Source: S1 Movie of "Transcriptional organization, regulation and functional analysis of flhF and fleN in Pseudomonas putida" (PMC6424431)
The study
The authors examine how the flagellar genes flhF and fleN are transcribed in the soil bacterium Pseudomonas putida, and use mutants to test what the two proteins do in flagellation, motility and biofilm formation. This species normally carries a tuft of flagella at one cell pole.

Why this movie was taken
It is the wild-type reference (strain KT2442, a rifampicin-resistant derivative of KT2440) in a set of four movies; the other three show deletion mutants lacking flhF, fleN or both. Live bacteria close to a surface are filmed by light microscopy. No fluorescent marker is described; the cells appear as small bright rods on a grey background. It is a single panel with black bars at left and right. There is no printed clock or scale bar, and frame interval and magnification are not stated for this movie. The file has 897 frames.

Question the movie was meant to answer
How do individual wild-type cells behave near a surface; which ones move, and what are their paths, speeds and changes of direction like?

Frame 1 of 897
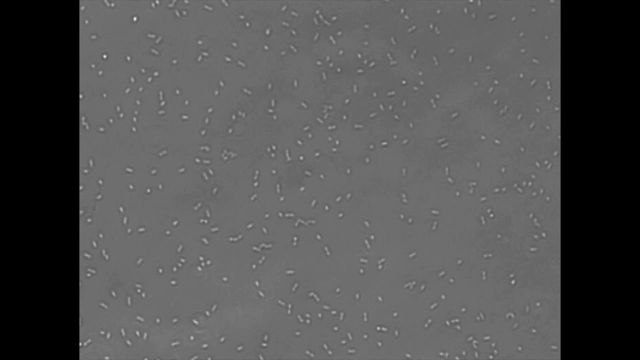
Each bright rod is a single *Pseudomonas putida* cell, visible without label because its body bends light differently from the medium; its flagella are too thin to resolve. In this species, a tuft of helical filaments at one pole is turned by rotary motors in the envelope, powered by the ion gradient across the inner membrane. From other work, the bundle can push the cell, pull it, or wrap around the body, and a switch in motor rotation often reverses the direction of travel. FlhF, a GTPase, helps place and build flagella at the pole, and FleN, a MinD-like ATPase, limits their number. With both intact, this strain sets the standard for swimming against which the mutants will be judged.

The population is now spread near the surface as several hundred mostly separate cells pointing in all directions, with no microcolonies or biofilm. Some rods are joined end to end and are probably dividing or newly divided, while a few short chains and clusters could be siblings or chance contacts. The round, dot-like cells are probably tilted or standing on a pole, perhaps attached by one end. A still frame cannot separate swimmers from attached cells; displacement over the coming frames will.

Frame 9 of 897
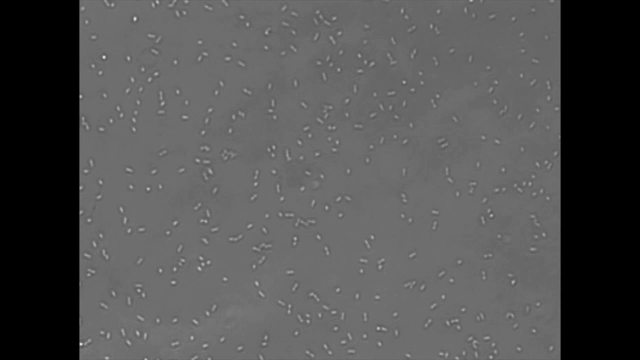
Most of the cells are held at the surface, and a minority are turning on the spot while staying attached. Nearly all the rods, pairs and chains keep their position and angle. They are probably stuck along the body, by adhesins or by close contact with the surface. A few isolated rods in the centre and right of centre turn in successive steps while their centres barely shift, as expected for cells fixed near one end. Two of them turn in opposite senses, the farther one clockwise by about 20 degrees per step and the nearer one anticlockwise. Their flagellar motors are probably still working, so torque that would drive swimming instead turns the tethered body.

A free cell also swims near the centre. A blurred body passes the pair just below the centre and runs about three body lengths up and to the left on a nearly straight course, becoming a wider disc as it leaves the focal plane. A rod lying farther below the centre has gone at the same time; it may be this cell, but the step between them is too long to be sure. Neighbours stay put, so flow is unlikely.

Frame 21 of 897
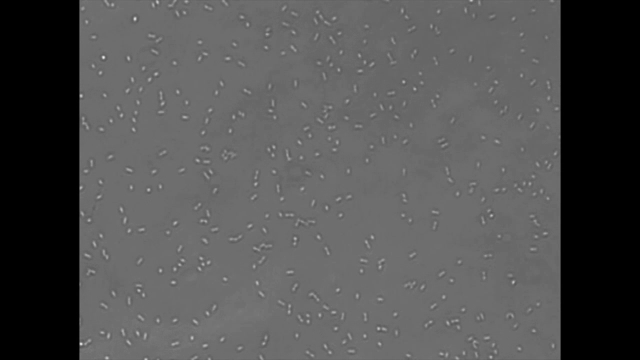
The surface population is still mostly held fast, while a few tethered cells keep pivoting. One rod just below and right of the centre swings from one diagonal to the other, passes through near-upright and flat orientations, and ends on the opposite diagonal, with its centre barely moving. Such large swings suggest a loose attachment near one end, probably with flagellar torque turning the body. Another rod, farther up and right, only rocks across a narrow angle and then largely holds its new tilt, so a second contact may restrain it or Brownian motion may suffice. Immediate neighbours stay still, which argues against flow or stage drift.

A new swimmer now enters from the left edge as a sharp rod close to the glass and advances about three body lengths between attached cells, heading inward and slightly upward. The blurred disc near the centre keeps moving away on its earlier line and fades, as expected for a cell swimming up out of focus. One free cell is therefore coming into the surface layer while another leaves it, on different headings.

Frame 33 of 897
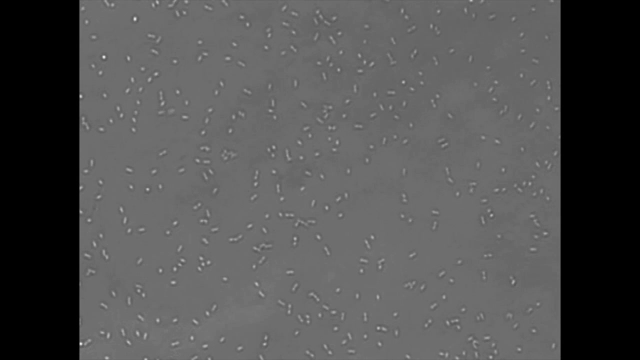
The swimmer that entered from the left keeps going, and one tethered cell now shows steady rotation. The swimmer covers about eight body lengths up and to the right in this short interval, so the rod missing from its earlier place and the slightly blurred rod now beside a fixed group higher up are one cell. It passes attached neighbours on a nearly straight course without reversing, which is active swimming rather than Brownian drift. Lower on the left, a fainter blurred body also moves steadily downward, probably another swimmer above the focal plane.

Right of centre, an isolated rod turns clockwise in every step, through about a third of a turn, while its centre stays close to one spot. Such one-way turning fits a rotary motor driving a body held near one end better than random swinging. The rod just below and right of the centre turns from nearly flat to steep while the rod beside it holds its angle, and a rod low in the field goes from flat to nearly upright. Most of the population stays fixed, so attached cells fall into two groups: pinned along the body, or free to pivot about a small contact.

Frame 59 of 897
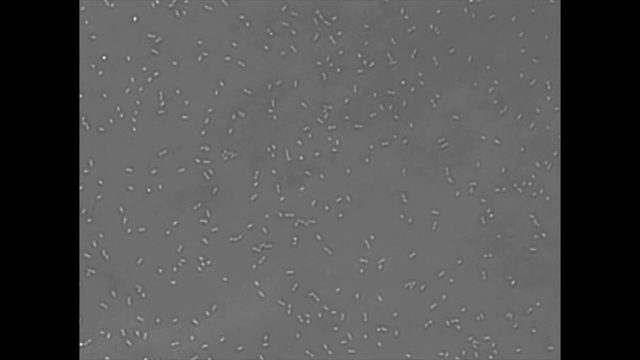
One wild-type cell keeps swimming across the surface population, extending the path that began at the left edge. The slightly blurred rod passes to the right between attached cells and reaches the upper centre. It covers roughly 14 body lengths along a gently wavering course, dipping once and then climbing, with no visible reversal. Attached neighbours stay put, so flow is unlikely, and this distance far exceeds Brownian drift over so short an interval. The polar flagellar bundle is therefore probably driving it, although whether it pushes or pulls cannot be seen. It advances by nearly one body length per recorded image; the unevenness from step to step cannot be read as a change of pace, because some images are repeated and the next step is then longer.

The cell passes very close to several neighbours without sticking, so closeness alone does not cause capture. Right of centre, the tethered rod goes from steep to nearly flat and beyond by clockwise steps only, continuing its one-way rotation, while most cells remain fixed.

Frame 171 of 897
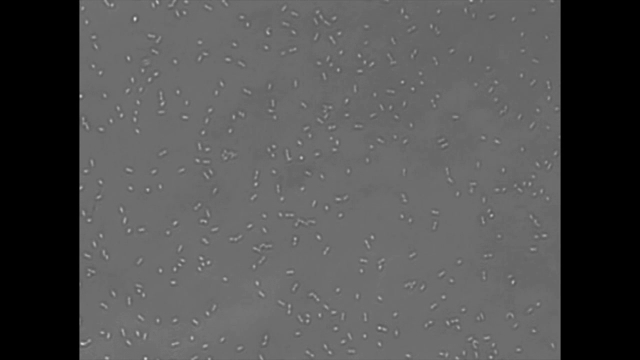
Wild-type cells stop near the glass and leave again during this interval, and one tethered cell repeatedly reverses its rotation. The swimmer that reached the upper centre slows beside a resident and brightens to a dot, as if pole-down. It creeps and tilts there for some 40 frames, then swims off around a right-hand bend and down the field for more than 20 body lengths, blurring as it goes. At the upper left, a bright dot-like cell tips over into a rod and swims out of view, so it had been standing on a pole; by the end a rod has come in from above toward the same residents. A blurred cell also crosses from the right edge to the upper left, over more than 30 body lengths.

Right of centre, the tethered rod turns clockwise, then anticlockwise, clockwise again, and finally anticlockwise for about two turns, while its centre circles a fixed point. Long runs in both senses favour motor switching over Brownian swinging. Below the centre, a rod that had been nearly fixed begins to swing widely, so pinning can loosen. Most cells stay pinned, and no microcolony forms.

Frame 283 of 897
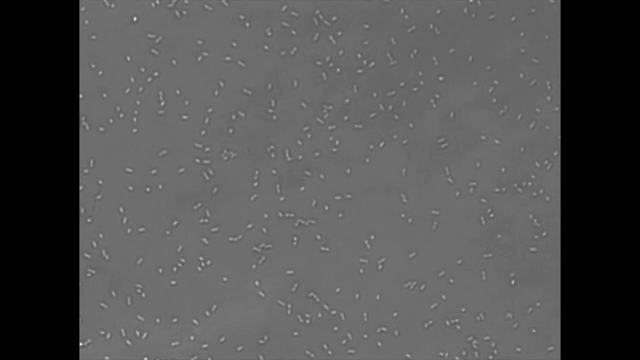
The tethered wild-type cell right of centre alternates between long clockwise and anticlockwise runs, each close to a full turn, as expected if its motors switch direction. Its lower-left neighbour turns mostly anticlockwise and more slowly, pausing near flat, so the two anchored bodies behave independently. Below the centre, the rod that had been swinging widely settles back on one diagonal, probably through a second contact. In the end-to-end pair just below the centre, the right-hand member changes angle, leaving a clear gap, so the two are not rigidly joined.

Free cells keep visiting. At the upper left, a rod that came in from above lies against two residents, slides around them, and leaves downward. One swimmer enters from the top edge and runs down the field for about 20 body lengths; another on the right descends about 18 while blurring out of focus. In the upper right, a blurred body moves away from the tethered rod on a curved course and sharpens into a bright cell at the end, so it has approached the glass. None of these paths shows a clear reversal. Most cells stay pinned.

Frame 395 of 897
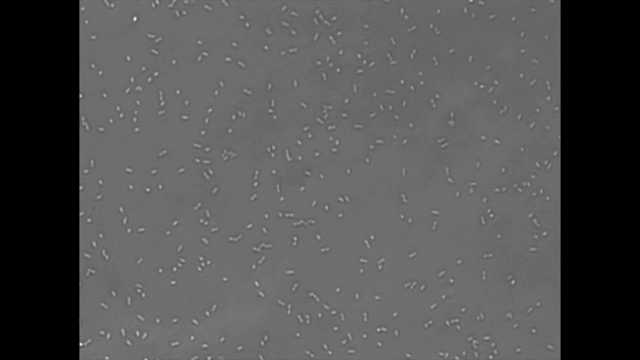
Two swimming wild-type cells reach the surface and stay beside residents by the end of this interval. One comes in blurred at the upper right, sharpens, touches an attached rod and then creeps downward for about eight body lengths at roughly a third of the usual swimming pace, until it lies against the tethered rod right of centre. Drag near the glass, a weak adhesive contact or a slower flagellar mode could explain the creeping. A second comes in farther to the right, passes between residents and stops next to one of them. The bright cell noted in the upper right leaves downward, pauses briefly beside a resident and then blurs away, so stopping is not yet capture.

The tethered rod itself turns mainly clockwise, about a full turn at a time with a half-turn the other way between, while its centre circles an off-centre anchor. That ordered rotation favours motor torque over random rocking. In the pair below the centre, both cells change angle out of step, supporting separate attachments. A dot-like cell near the centre brightens and dims in place, probably tilting on its attached pole. Most cells remain pinned.

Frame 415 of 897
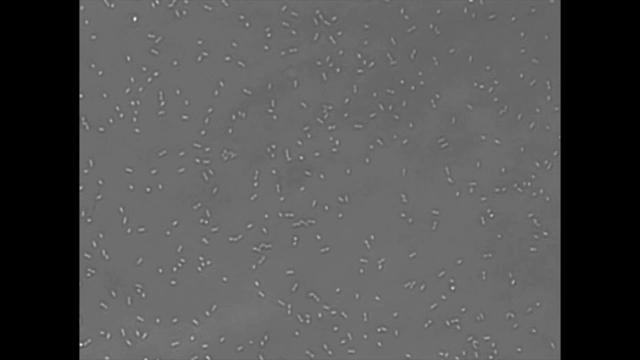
A swimming cell now appears to reach the surface pole-first. In the lower right, a blurred disc hovers beside an attached rod, then sharpens in place into a bright dot. A cell above the focal plane has probably descended and met the glass by one end, although lasting adhesion is not yet shown.

An earlier visitor, meanwhile, lets go. Right of centre, the cell lying against the tethered rod first blurs into a disc that keeps touching the rod, then sharpens again so that the two look like an upright pair. Between one image and the next it is gone from the rod, and a free rod lies about two body lengths away, so it has probably detached and started to swim. The tilting before departure suggests that it was held by one end. The tethered rod keeps turning clockwise, so its own anchor survived the contact.

In the pair just below the centre, the right-hand cell swings to upright while its partner holds its angle, again fitting separate anchors. The dot-like cell near the centre is bright again at its usual spot. Most cells remain pinned.

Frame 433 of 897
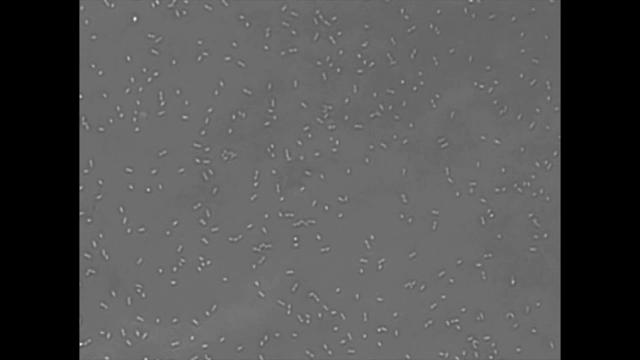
Several free wild-type cells now travel through the surface layer at once, on opposite headings. Near the upper centre, a blurred cell moves rightward and sharpens as it passes a resident, so it has probably swum down toward the glass. Left of centre, a second rod runs rightward for about ten body lengths, rising, dipping slightly and rising again. The cell that had just left the tethered rod right of centre curves back in a right-hand turn, passes the rod closely and runs leftward for about ten body lengths: a near reversal of heading soon after leaving the surface. Opposite headings among motionless neighbours argue against flow and favour flagellar propulsion.

The pole-first arrival at lower right tips over into a rod, moves past two residents and leaves to the right, so its contact was transient. The dot-like cell near the centre has dimmed but remains, as expected for a tilting body.

Right of centre, the tethered rod turns clockwise in every step, about half a turn in all, which brings it back to its first diagonal. Most cells stay pinned.

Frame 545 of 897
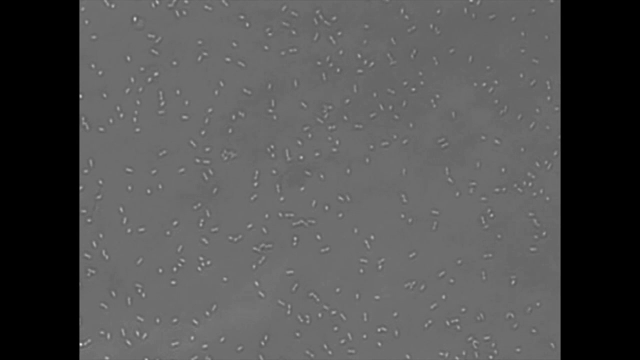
Wild-type swimmers now give long, well-resolved paths, and near the glass some of them circle. The cell heading left crosses about 30 body lengths to the upper left, stops sharply beside a resident, then edges back rightward and blurs out of focus. The rod from left of centre runs rightward nearly 40 body lengths to the right edge without reversing. Just right of the centre, a swimmer appears as a bright dot, moves on and bends around a tight right-hand loop among residents; another comes up from the bottom, turns right and lifts out of focus. In other P. putida near a coverslip, wall torque bends paths and cells pushed by their bundle turn right (PMC5711944), so these are probably pushers, although the viewing side is unknown here.

Right of centre, the tethered rod turns clockwise for almost two turns, anticlockwise for nearly one, then clockwise again, which favours motor switching. Its lower-left neighbour turns more slowly, mostly anticlockwise, with pauses. In the pair below the centre, both cells still change angle. Most cells remain pinned.

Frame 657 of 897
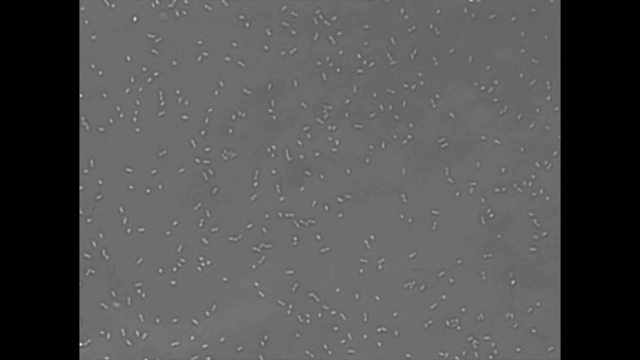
One wild-type swimmer circles near the glass while another shuttles between residents. The small dots seen in the open space right of the centre are probably one cell: it rises, bends right, descends, comes back left and repeats the loop before heading upward, about two right-hand circuits without reversing. Continuous bending in one sense is expected of a cell swimming close to a wall.

Low on the left, a rod leaves at the edge and a rod re-enters at the same place a few images later, probably the same cell after a reversal. It slips between attached cells, backs off, stays against one of them for some 20 frames, then departs rightward and blurs. At the upper left, a blurred body sharpens and swims rightward for about ten body lengths, then curves down. A blurred ring nearby shifts only about two body lengths through the whole interval, probably a cell hovering above the glass, so any current is very slow.

Right of centre, the tethered rod first turns anticlockwise, then clockwise for nearly two turns; what looks like a rest in widely spaced views is a missed half-turn. Its lower-left neighbour turns more slowly and in both senses. Most cells remain pinned.

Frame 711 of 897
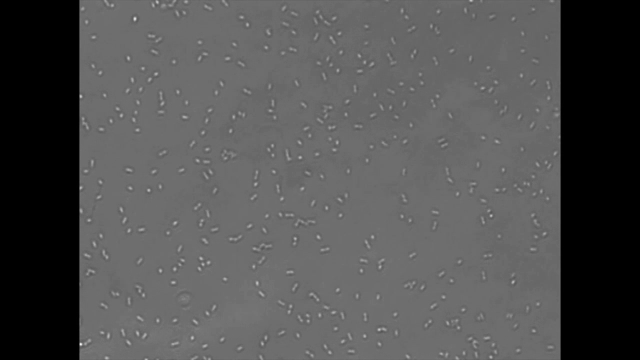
The most active tethered wild-type cell right of centre turns anticlockwise for more than a full turn, then switches to clockwise and keeps going, while its centre stays within a small loop. Its flagellar motors are probably driving this. The lower-left neighbour turns slowly and then stays steep, and in the pair below the centre the right-hand cell goes from nearly flat to upright.

Free cells approach and leave the glass. Low on the left, the visitor that had left its resident shifts rightward by roughly ten body lengths as a blurred body, then almost stops as a wider ring, so it probably slowed above the focal plane; the small return could be drift. Another rod comes up from the bottom edge into the same group and stays beside residents. From right of centre, a blurred disc travels leftward and downward for about 18 body lengths and sharpens into the new rod near the bottom, a swimmer that has descended rather than a settled cell. The circling cell right of the centre leaves toward the upper centre, and a rod from the upper left swims down about 13 body lengths before blurring. Most cells remain pinned.

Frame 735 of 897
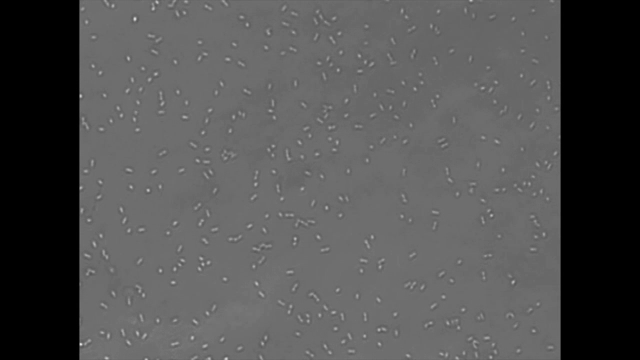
The most active tethered wild-type cell right of centre turns clockwise at every step, more than half a turn in all at nearly 20 degrees per step. This steady, one-way rotation, about an anchor away from mid-body, is what a working motor should give. Another anchored cell behaves differently: in the lower right, a body rocks between upright and diagonal while its bright lower end stays put. That end is probably the anchor, and the narrow arc suggests a second contact, motor switching or Brownian rocking rather than full rotation.

Low on the left, two swimmers can be followed. The rod that had come in from the bottom and stopped beside residents pulls away up and to the left, so its contact was brief. A second enters from the left edge, passes beneath the same group, and spreads into a disc and then a faint ring as it rises out of focus. The older ring nearby fades almost in place. The rod near the bottom, below and left of the centre, swims on and leaves the field. Most cells remain pinned.

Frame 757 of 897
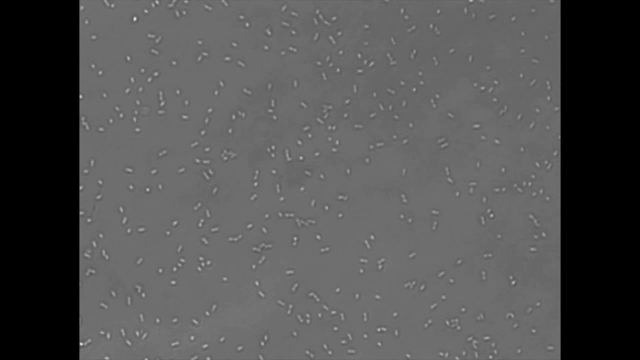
Two tethered wild-type cells right of centre turn in opposite senses, a clear sign of rotation driven by flagellar motors. The farther one turns clockwise through about three-eighths of a turn, then starts to reverse at the end of the interval; the one nearer the centre turns anticlockwise by a similar amount. Both shift their centres along small arcs, as expected for anchors away from mid-body. Opposite senses rule out a shared current, and steady progress makes Brownian rocking unlikely. Opposite motor directions or attachment by different ends could explain the difference, and the reversal favours switching in that cell. A third, shorter rod farther down changes angle by about 50 degrees or more between images, too fast for its direction to be read.

A free cell also swims in at the right. A blurred disc passes an attached rod, travels leftward for roughly ten body lengths on a nearly straight course and sharpens into a rod, so it has probably descended toward the glass. It does not reverse. Absolute speed cannot be measured, and most cells stay pinned.

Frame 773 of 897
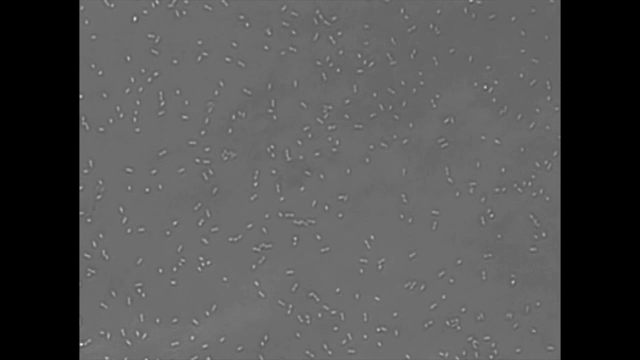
The incoming wild-type swimmer now stops at the surface against the active tethered rod right of centre, a path that ends in contact. It continues leftward for about two body lengths, meets the rod within a few images, slides across it and stays against its far side. The resident changes angle and is shifted as the newcomer crosses, so it was pushed by contact or by flow from the newcomer's flagella, which fits a body held at one small anchor. Whether the newcomer has adhered lastingly remains unknown.

The tethered rod nearest the centre keeps turning anticlockwise, through almost half a turn, from nearly flat through upright to nearly flat again while its centre shifts along a short arc. This strengthens the case for motor-driven rotation. The shorter rod lower down turns by about 50 degrees or more per image, so its direction, and any switch, cannot be read.

At the upper left, a blurred ring moves rightward about six body lengths, probably a cell swimming above the focal plane. Most cells stay pinned.

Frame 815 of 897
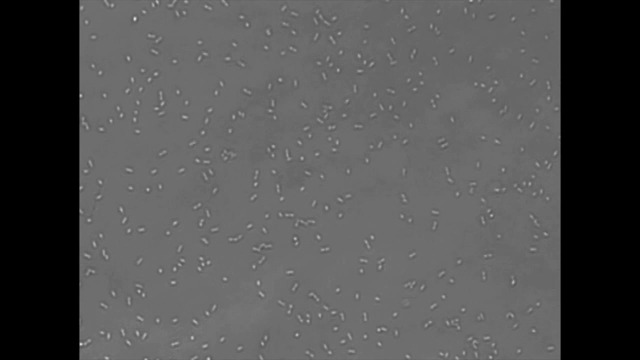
The visiting wild-type cell lets go of the tethered rod and swims away, some 30 frames after touching it. It brightens against the rod, stands out as a dot, then tips into a free rod that runs down and to the right for about nine body lengths and blurs out of focus. The rod left behind keeps turning about the same anchor, so it is the resident.

Another free cell reaches the surface apparently pole-first. Left of the upper centre, a blurred disc moves rightward, then bends upward and slightly back as it sharpens into a bright dot among attached cells. It is probably the earlier upper-left ring; drag near the glass or a motor change may have slowed it. A second blurred disc moves leftward from the right side to below the centre, about 15 body lengths, and a rod enters at the left edge heading rightward. These opposite headings make a shared current a poor explanation.

The tethered rod nearer the centre turns mostly anticlockwise, now by over 40 degrees per image, faster than before. In the pair below the centre, both bodies reorient and end with a clear gap. Most cells stay pinned.

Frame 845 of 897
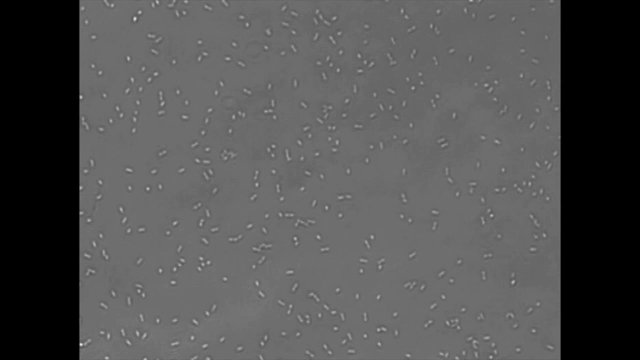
The cell that had just met the surface pole-first does not stay. Beginning as a bright dot among attached cells, it edges leftward for about four body lengths, merges in view with a neighbour, emerges as a rod along the surface and passes below a second resident. It then turns sharply and heads back down and to the right, ending against a third group of residents. Having arrived heading rightward, it has changed direction strongly twice near the glass; motor reversal is a likely cause, but contact or a flick of the body could also turn it.

A different cell comes in from the left. It swims rightward about eight body lengths close to the surface, then spreads into a disc and a faint, wide ring as it lifts off. Below the centre, a blurred disc runs leftward about 14 body lengths and sharpens into a rod near the bottom.

Right of centre, the active tethered rod turns anticlockwise at every step, well over a full turn. The dot-like cell near the centre brightens and dims in place again, and in the pair below the centre both rods swing nearly into line. Most cells stay pinned.

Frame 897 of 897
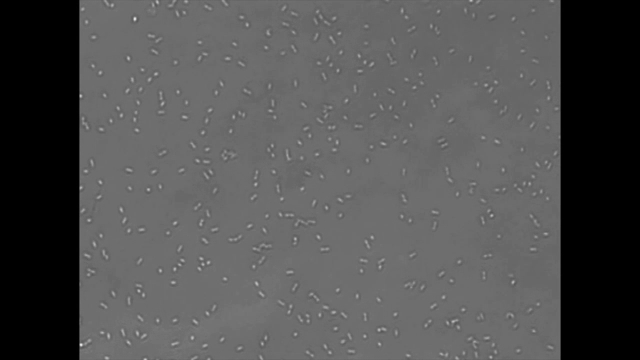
Anchored wild-type cells are still turning as the movie ends, so their flagellar motors probably remain active. The rod right of centre turns clockwise, anticlockwise, then clockwise again, each run about half a turn. Its lower-left neighbour still turns mainly anticlockwise. In the pair below the centre, the left-hand rod tilts out of line, again fitting separate anchors.

The cell that had touched several residents left of the upper centre shows once more as a bright dot, then heads upward as a blurred disc and is gone, so none of its contacts held. Near the bottom, the swimmer that came from the right passes a resident, draws a tight right-hand loop about three body lengths wide and leaves at the lower edge. At the upper left, a rod lying beside a bright attached cell lifts into a blurred disc, probably tilting up or detaching.

Overall, this wild-type sample combines a large, stable pinned population, a minority of turning tethered cells, and a few swimmers that mostly linger briefly and leave, although one arrival in the upper right has stayed. No microcolony forms. Absolute speeds cannot be measured without timing and scale.

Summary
Wild-type *Pseudomonas putida* swims by turning a polar tuft of flagella with ion-driven motors; FlhF and FleN help set the tuft's place and number. Here most of nearly 400 cells stayed pinned from frame 1 to 897: 387 of 392 starting places were still occupied at the end, and about 85% of the clear rods kept their angle. Roughly 25 of 320 rods turned or rocked about small anchors. One, right of centre, made long runs in both senses throughout, switching many times; its neighbour turned mostly anticlockwise.

Free cells passed through the surface layer in most intervals. Paths of 10 to nearly 40 body lengths were common (for example 13–59, 415–503). Several visitors stopped beside residents and left again: at the upper centre (about 67–103), against the tethered rod (381–413 and 761–789), and at the lower right (415–433). One arrival in the upper right (about 346–379) was still attached at 897. No microcolony formed.

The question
Most cells do not travel; a few swim freely. Swimming paths are straight to gently curved in many cases, but near the glass several cells bend into tight right-hand loops (497–535, 583–640, 839–867). In other P. putida, cells pushed by their bundle near a coverslip turn right through wall torque (PMC5711944); the viewing side here is unknown. Sharp swimmers advance about 0.8 body lengths per recorded image, creeping visitors about a third of that. Much of the unevenness between steps comes from repeated images, not the cells. Strong changes of heading occur mostly after contact with residents (413–425, 599–613, 827–845) and are probably reversals or near reversals, but no push or pull mode can be seen. Opposite headings among fixed neighbours rule out flow as the main cause. Absolute speeds need timing and scale, and reversal frequency needs many more tracks.

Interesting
First, a tethered cell rotates in long clockwise and anticlockwise runs, some of two turns (frames 19–73, 123–163, 411–495, 805–843). Successive steps keep the same sense far more often than chance, so motor-driven turning is well supported and switching is likely. In the film of the mutant lacking flhF, 2 of 319 rods turned freely against 12 of 320 here, which agrees, though conditions may differ. A paralysed-motor mutant and labelled flagella would test it.

Second, surface contact is usually brief. Visitors tilt end-on, creep or nestle against residents for tens of frames, then swim off, often on a new heading; one stayed. The cells may sample the surface before committing, with motor reversal helping escape. Confidence is moderate, from a handful of events. Three-dimensional tracking of contact times in wild type, adhesin mutants and cells with fixed motor direction would help.

Third, pinned and pivoting cells coexist, and few change state; one rod below the centre loosened, swung widely and settled again (about 100–230). Pinned cells may have more adhesin contacts, fewer active flagella or low motor power. The contrast is clear; its cause is a guess. Labelling flagella and the adhesin LapA, and measuring membrane potential in the same cells, could separate these.

